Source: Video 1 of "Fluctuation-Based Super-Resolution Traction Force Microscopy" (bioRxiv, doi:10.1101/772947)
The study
The authors combine traction force microscopy with fluctuation-based super-resolution imaging. Many frames of fluorescent beads in a soft gel are processed into one sharper image, and bead shifts relative to the gel after cell removal are used to calculate the forces cells exert.

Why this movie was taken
It tests the method in extended live imaging. Untreated human U-251 glioma cells with endogenously tagged paxillin-eGFP (a focal adhesion marker) sit on a fibronectin-coated 9.6 kPa polyacrylamide gel with 40 nm beads at its top. Spinning-disk confocal; beads processed with LiveSRRF, paxillin denoised by Noise2VOID. Top row, left to right: paxillin (grey), bead displacement map (pixels), traction map (Pa); in both maps blue is low and red high. Both are computed from the beads, which are not shown. Bottom row: the yellow-boxed region (ROI) magnified. Stated interval 5 min; the printed clock runs from 0 to 110 min (20 frames, so spacing may not be uniform; use the clock). Scale bar 10 µm.

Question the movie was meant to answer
Where do the cells displace and pull on the gel, does this change over time in relation to paxillin and the cell edge, and do the cells appear affected by the imaging?

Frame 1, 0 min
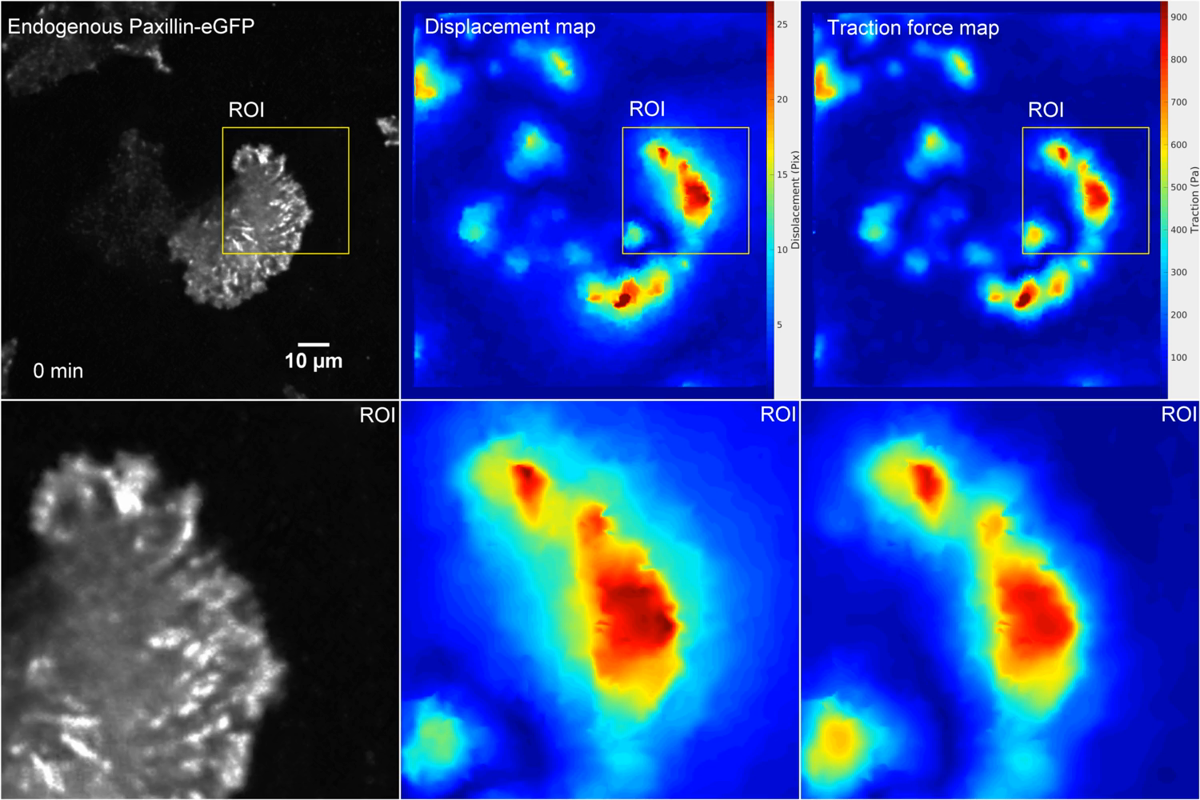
U-251 glioma cells grip the fibronectin-coated gel through focal adhesions, where integrins outside connect through talin, vinculin and paxillin to actin inside. In general, myosin II pulls on actin bundles and adhesions pass that tension to the gel, while actin polymerization pushes the edge forward and new adhesions form behind it. Paxillin marks where adhesion machinery assembles, not how much force it carries, so the experiment asks how closely paxillin, the cell edge and bead-derived traction follow one another, and whether the cells tolerate repeated imaging.

At the start, the brightest cell is well spread and already under tension. Its elongated paxillin plaques lie mostly perpendicular to its convex outer margin, and traction forms a broken crescent beneath that margin, with much of the cell centre low. The load is highest at the lower margin, where it reaches the top of the scale (about 900 Pa). The cell is therefore probably pulling inward from its rim, although the maps give magnitude, not direction. In the ROI, a broad patch of about 860 Pa lies under the dense lateral adhesions; a smaller but equally strong peak matches the bright cluster in the lobed protrusion, and a weaker one (about 630 Pa) lies near inner streak-like adhesions. The dim neighbour also has moderate traction spots, up to about 550 Pa, so faint paxillin need not mean no pulling. Protrusion or retraction cannot be judged yet.

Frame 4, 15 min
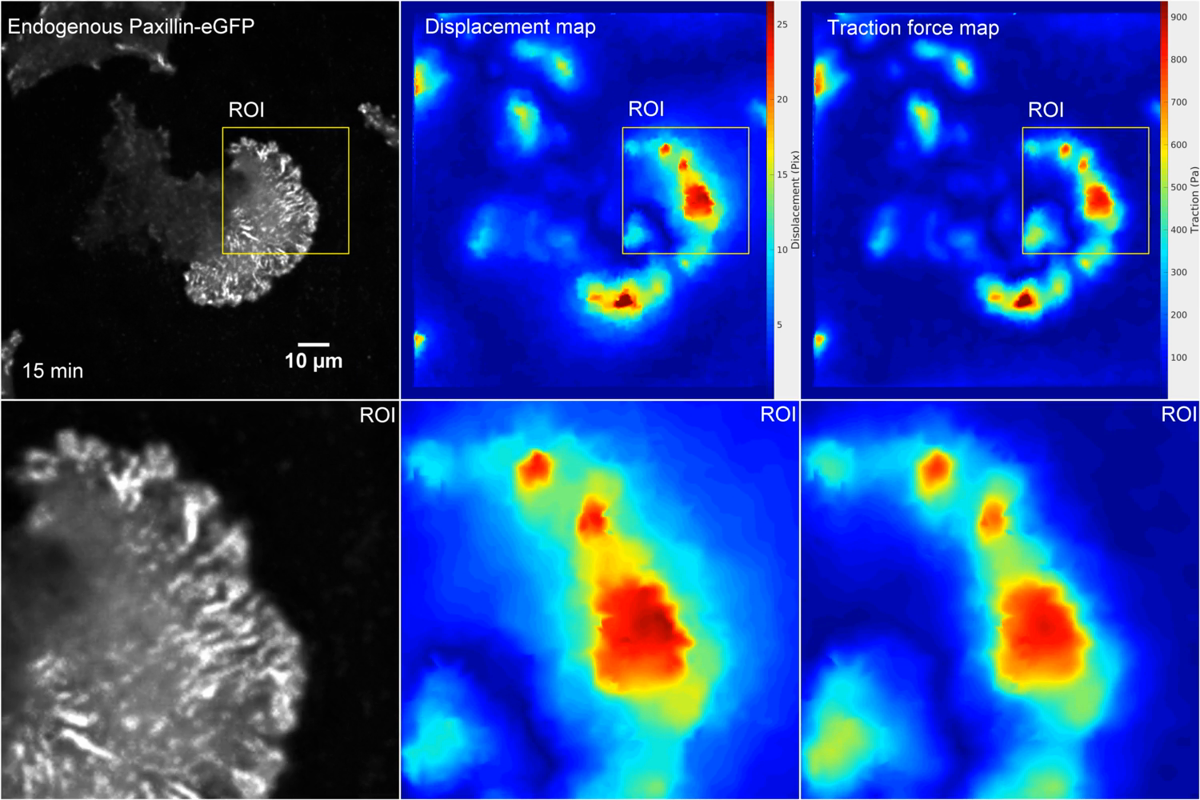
The bright cell is advancing on one side and letting go on the other, so it is becoming polarized. Its convex margin in the ROI moves outward by roughly 2–5 µm along most of its length, and new paxillin plaques fill the gained strip, probably nascent adhesions forming behind actin-driven protrusion and elongating under tension.

Traction does not simply follow the edge. The strongest lateral patch stays nearly in place as the margin passes it, rising at 5–10 min and then easing, so older, load-bearing adhesions probably hold while newer peripheral ones carry less. The protrusion's broad peak shrinks to a compact focus, and the inner peak weakens although streak-like paxillin remains there.

On the opposite side, the bright cell's broad wing beside the dim neighbour narrows to a paxillin-rich point by 10 min. Traction at that tip doubles from about 300 to 600 Pa as it narrows, then vanishes with the point at 15 min. The rear tension thus gathers on a few last adhesions before they release. The neighbour spreads into the vacated area, so contact may contribute. It also pushes its upper extension out by about 11 µm, and its traction site moves outward with it. There is no sign of general rounding or damage.

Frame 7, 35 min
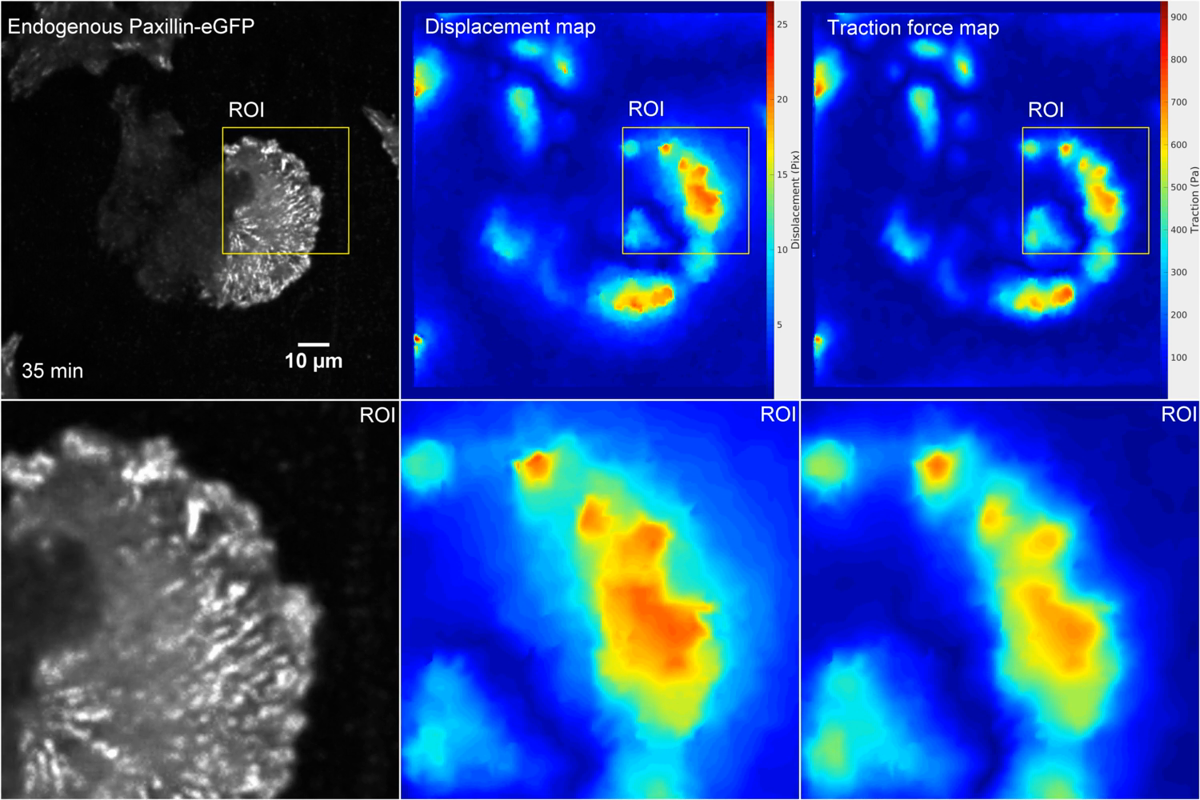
The bright cell is spreading its load over a longer stretch of rim while its shape becomes a smoother, more compact fan. The ROI margin gains about 1–3 µm along the upper bulge and about 5 µm in the shallow notch just above it, and the large plaques give way to smaller, more discrete ones. The lateral traction peak falls from roughly 850 to 650–700 Pa and extends along the flank, with a new focus of about 620 Pa behind the filled notch by 35 min. Adhesion turnover could explain this, as could lower myosin tension.

One plaque near the upper margin stays bright and fixed while the edge passes it, yet the traction beneath it dips and partly recovers. Paxillin can therefore persist while load changes.

At the trailing lower corner, the cell withdraws by up to about 9 µm as the dim neighbour spreads in. The peak there stays near maximal to 25 min, then eases and becomes stronger toward the front end, consistent with rear release. Between 25 and 30 min the neighbour also pulls in its far margin by about 9 µm, so its body shifts toward the bright cell rather than away from it. Continued protrusion and remodelling argue against overt photodamage, though a subtle imaging effect on traction cannot be excluded.

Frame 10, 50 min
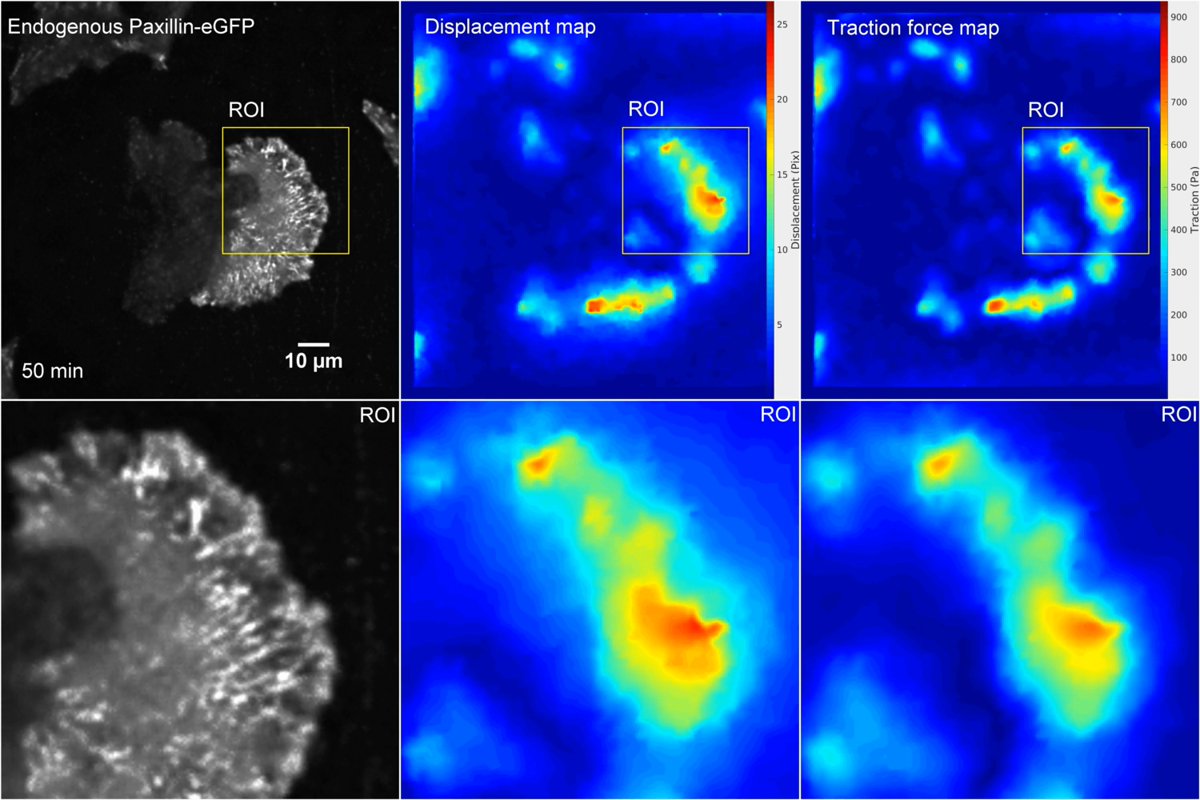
The bright cell keeps advancing but narrows its pulling to fewer sites. Its lateral bulge gains about another 2 µm, and the nuclear region shifts the same way. Flank traction is still broad at 40 min, then contracts to one focus of roughly 700–750 Pa under the dense bulge adhesions. The fixed plaque near the upper margin stays bright as local traction falls to below 500 Pa, further separating paxillin from load; actomyosin tension is probably being redistributed. At the inner adhesions, streaks and traction decline together, consistent with disassembly.

The trailing corner re-extends by a few micrometres, and its peak moves back to the rear tip at about 750 Pa, so the release inferred at 35 min was temporary or incomplete.

The dim neighbour lets go of its old hold. Its far margin withdraws by about 9 µm, mostly at 40–45 min, and the traction spot beneath it, about 360 Pa at 40 min, disappears. Its upper extension retracts by about 10 µm in the same step as traction there weakens. Meanwhile its lower end spreads about 7 µm, and a new traction site beneath it builds from background to nearly 400 Pa. Far-side release paired with new anchorage looks like migration rather than collapse. Summed traction under the two cells has nevertheless dropped by about a quarter since the start, although there is no overt damage.

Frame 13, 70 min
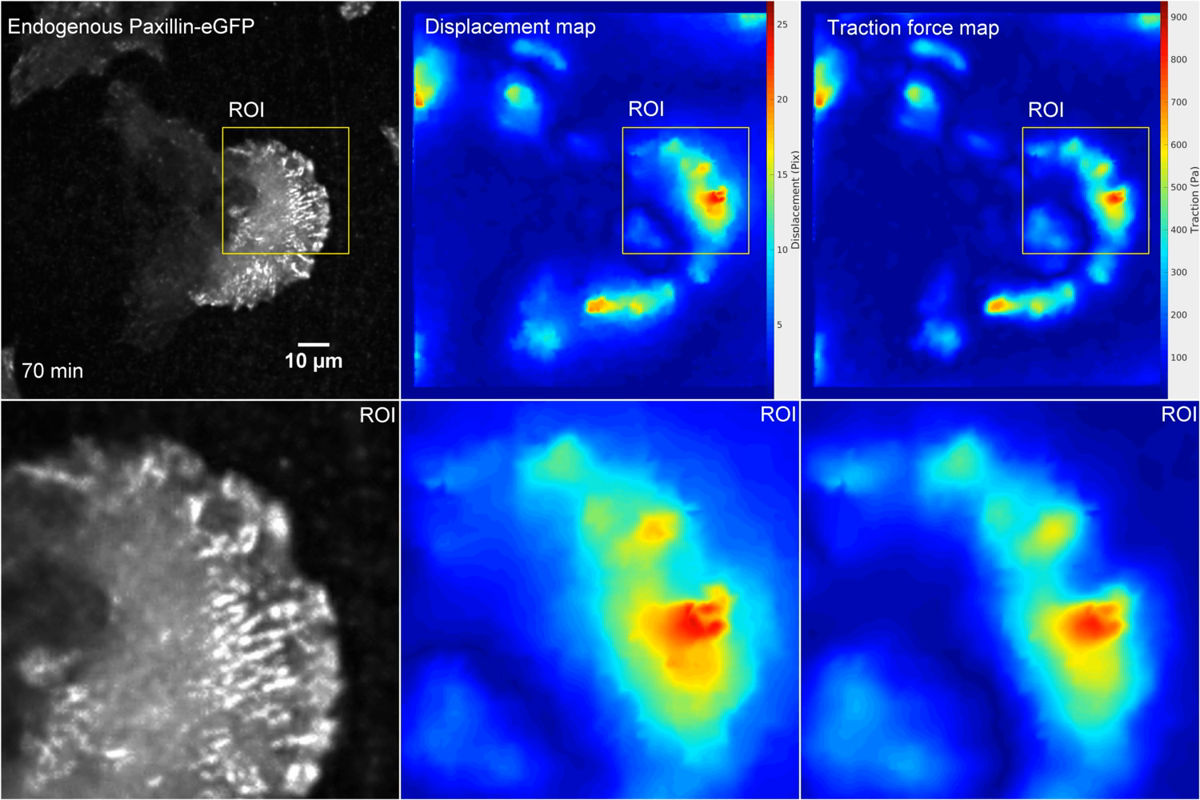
The bright cell's advance has nearly stalled at the lateral bulge (under about 1 µm gained), but its grip there is tightening. Bulge adhesions become longer, parallel streaks perpendicular to the edge as traction concentrates and rises to about 800 Pa, consistent with actin bundles pulling on maturing adhesions. Here paxillin organization and load rise together.

Just above, the shoulder advances about 2 µm by 70 min; paxillin collects near its rim beside a new focus of about 550–600 Pa. The long-fixed plaque shrinks, and traction near the upper margin falls to around 400 Pa, suggesting load transfer through adhesion turnover. Trailing-corner traction also eases. At the upper rear corner, paxillin thins and the small traction site under it fades, so the bright cell is loosening its hold there beside the neighbour.

The dim neighbour reverses its upper retraction, re-extending roughly 12 µm and lengthening downward too. Its upper traction site follows the extension outward, strengthening mostly after 55 min to about 500 Pa, so protrusion probably precedes anchorage and pulling. This renewed extension argues against overt photodamage.

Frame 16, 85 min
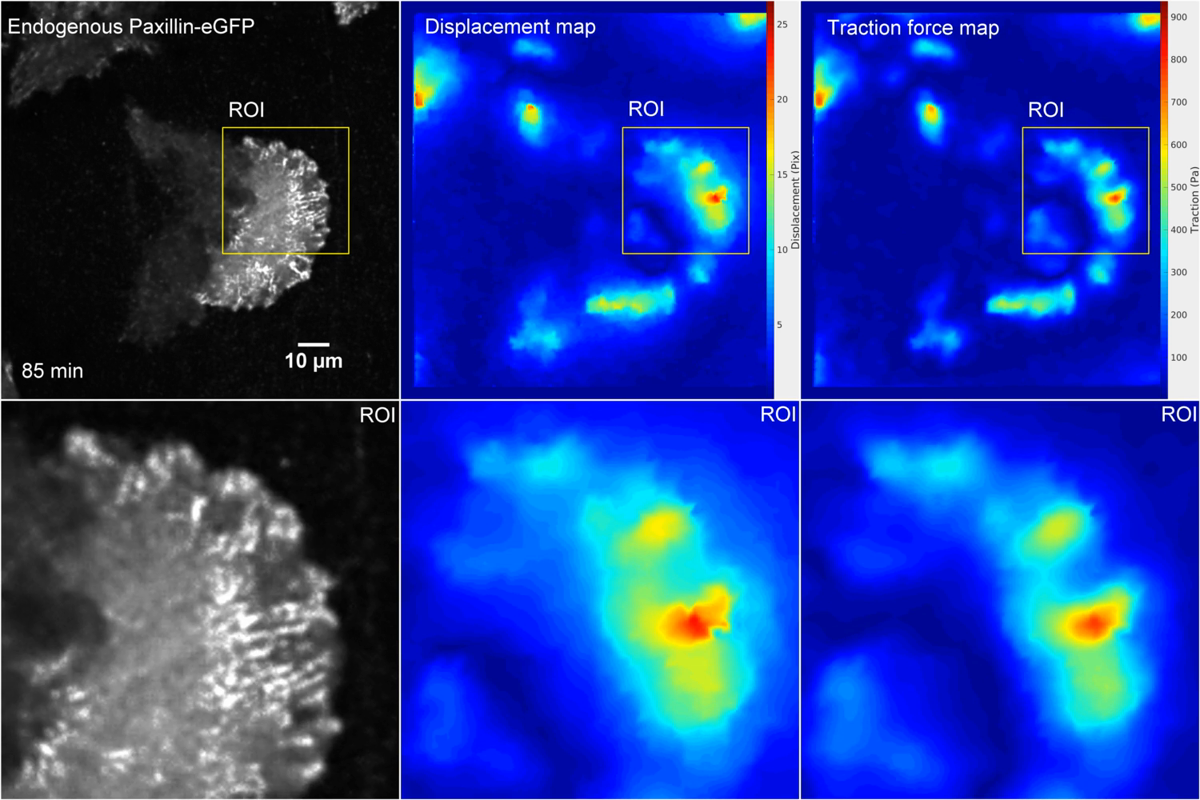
The dim neighbour is letting go of its outer upper grip and re-anchoring closer to its body. Its upper traction site weakens to about 390 Pa by 75 min while the extension is still largely out. By 80 min the extension has pulled back roughly 7 µm into a narrow point as gel displacement beneath it starts to rise, and by 85 min a compact peak of about 650 Pa sits a few micrometres behind the tip. That order suggests distal adhesion release, recoil, then tension gathering on fewer remaining adhesions. Paxillin there stays faint despite the strong pull.

The bright cell has paused at its bulge. Its main peak holds at about 770 Pa under the parallel streaks, but the flank below eases to about 450–500 Pa and paxillin along the rim thins. Its upper rear corner withdraws about 6 µm and the neighbour's faint signal moves in. A fresh paxillin-rich lobe marks the new corner at 85 min over weak traction (about 320 Pa), consistent with young adhesions not yet heavily loaded. The lower trailing corner's peak eases to about 500 Pa.

The traction panel at 80 min cannot be used: it does not match that frame's displacement map and is a misplaced copy from another time. The real displacement shows no jump at the shoulder. The neighbour's renewed pulling argues against general loss of contractility, although summed traction under both cells is now about 40% below its start.

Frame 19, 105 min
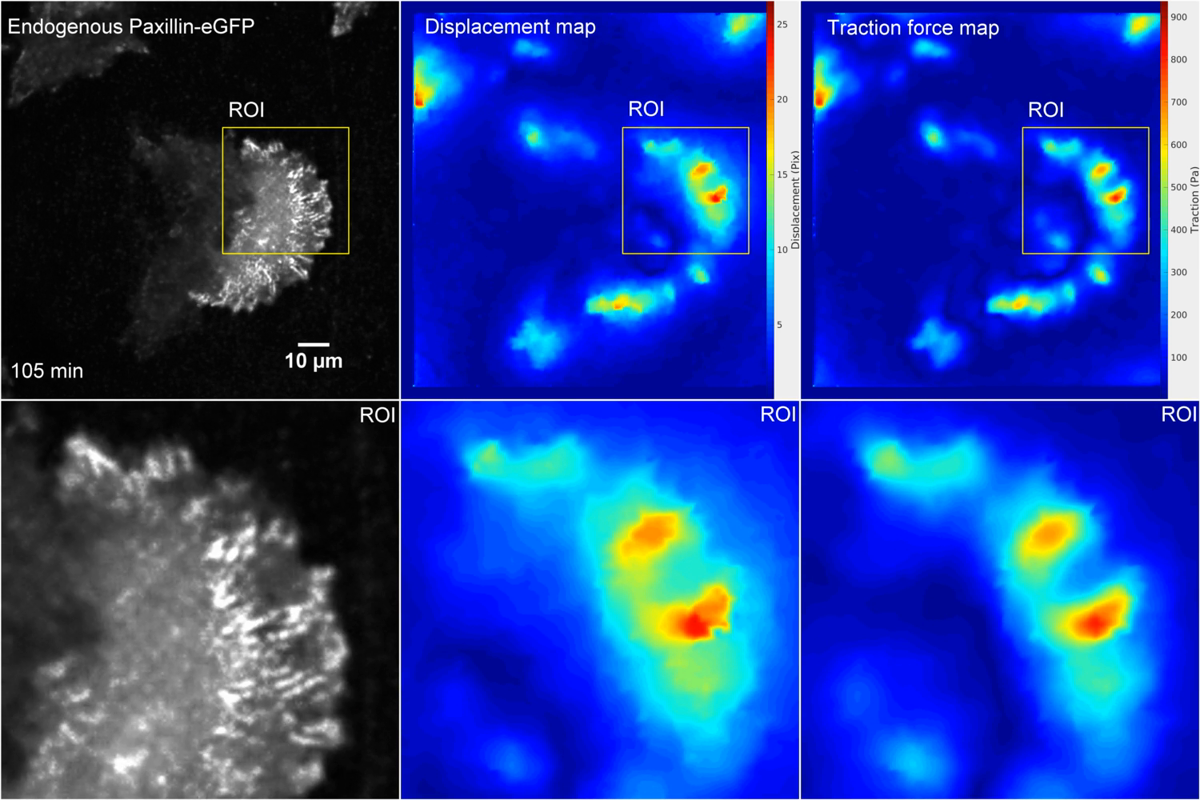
The bright cell is tightening its grip along the front while its outline barely moves, with the bulge gaining only about 1 µm. At the shoulder, rim lobes of paxillin fade and the edge draws back slightly, while streaks a few micrometres inside strengthen. The focus beneath climbs from about 530 to 660 Pa by 100 min and then holds. Displacement rises with it, so the load gain is real. Adhesions there probably matured behind a protrusion that failed.

The long-fixed plaque near the upper margin is gone by 95 min, after more than 80 min in place and well after the traction around it had faded. For comparison, mature adhesions in U2OS cells last about 55 min on average [PMC3726642].

At the new upper rear corner, paxillin gathers into an oblique bundle and traction rises steadily from about 320 to 470 Pa, supporting the earlier idea that these young adhesions were not yet loaded. Beside it, short parallel streaks form while their traction stays near 400 Pa, so alignment alone does not bring more load. The bulge peak holds near 800 Pa. Near the lower trailing corner, traction rises again to about 600–630 Pa, but about 5 µm ahead of the tip, so the rear load has moved forward.

The dim neighbour loses about 40% of its upper peak by 95 min, before its tip withdraws about 7 µm; by 105 min a peak of about 470 Pa re-forms farther inward. Release, recoil and re-gripping thus repeat here. Renewed loading argues against overt photodamage.

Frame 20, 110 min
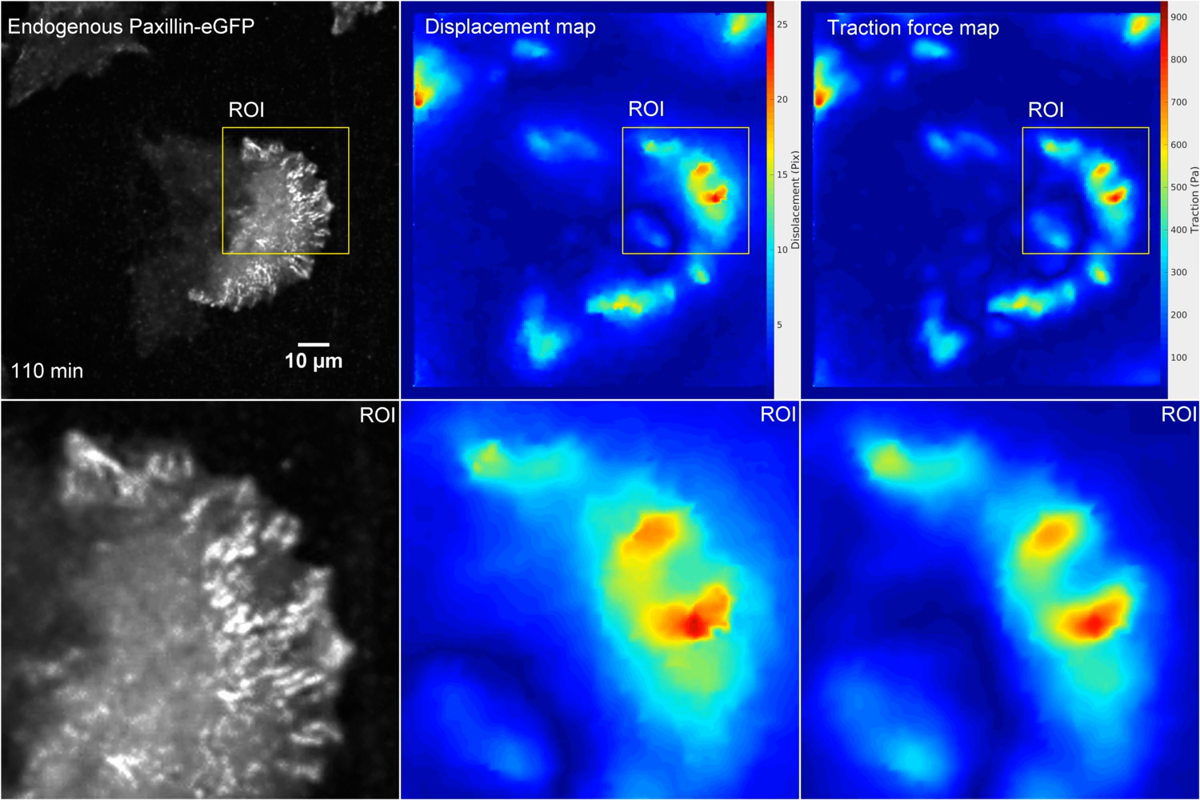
The bright cell holds its load while its edge remodels, and the dim neighbour lets go further at its upper end. Both main traction peaks in the ROI stay near 670 and 800 Pa, yet the bulge rim draws into a paxillin-rich point as the margin just below it pulls back by about 1 µm. The rim is probably sagging between firmly held adhesions. Paxillin also sharpens along the shoulder without added traction there. The oblique adhesion bundle at the upper rear corner loads further, to about 520 Pa. Inner-adhesion traction broadens weakly, to at most about 330 Pa, while the lower trailing corner eases to about 550 Pa.

The neighbour's upper peak drops from roughly 470 to 300 Pa as its tip withdraws about 2 µm, consistent with continued adhesion release, while its lower end still pulls at nearly 400 Pa.

Over the whole movie, traction concentrates a few micrometres behind the edge at selected adhesions, and paxillin predicts its location better than its strength. Summed traction under the two cells fell by about 40% over the first 75 min, more steeply under the neighbour, and then levelled off. Cell remodelling could explain this, but so could a slow effect of imaging. Both cells still remodel and pull at 110 min, so overt photodamage is unlikely, though without an unimaged control subtle effects remain possible.

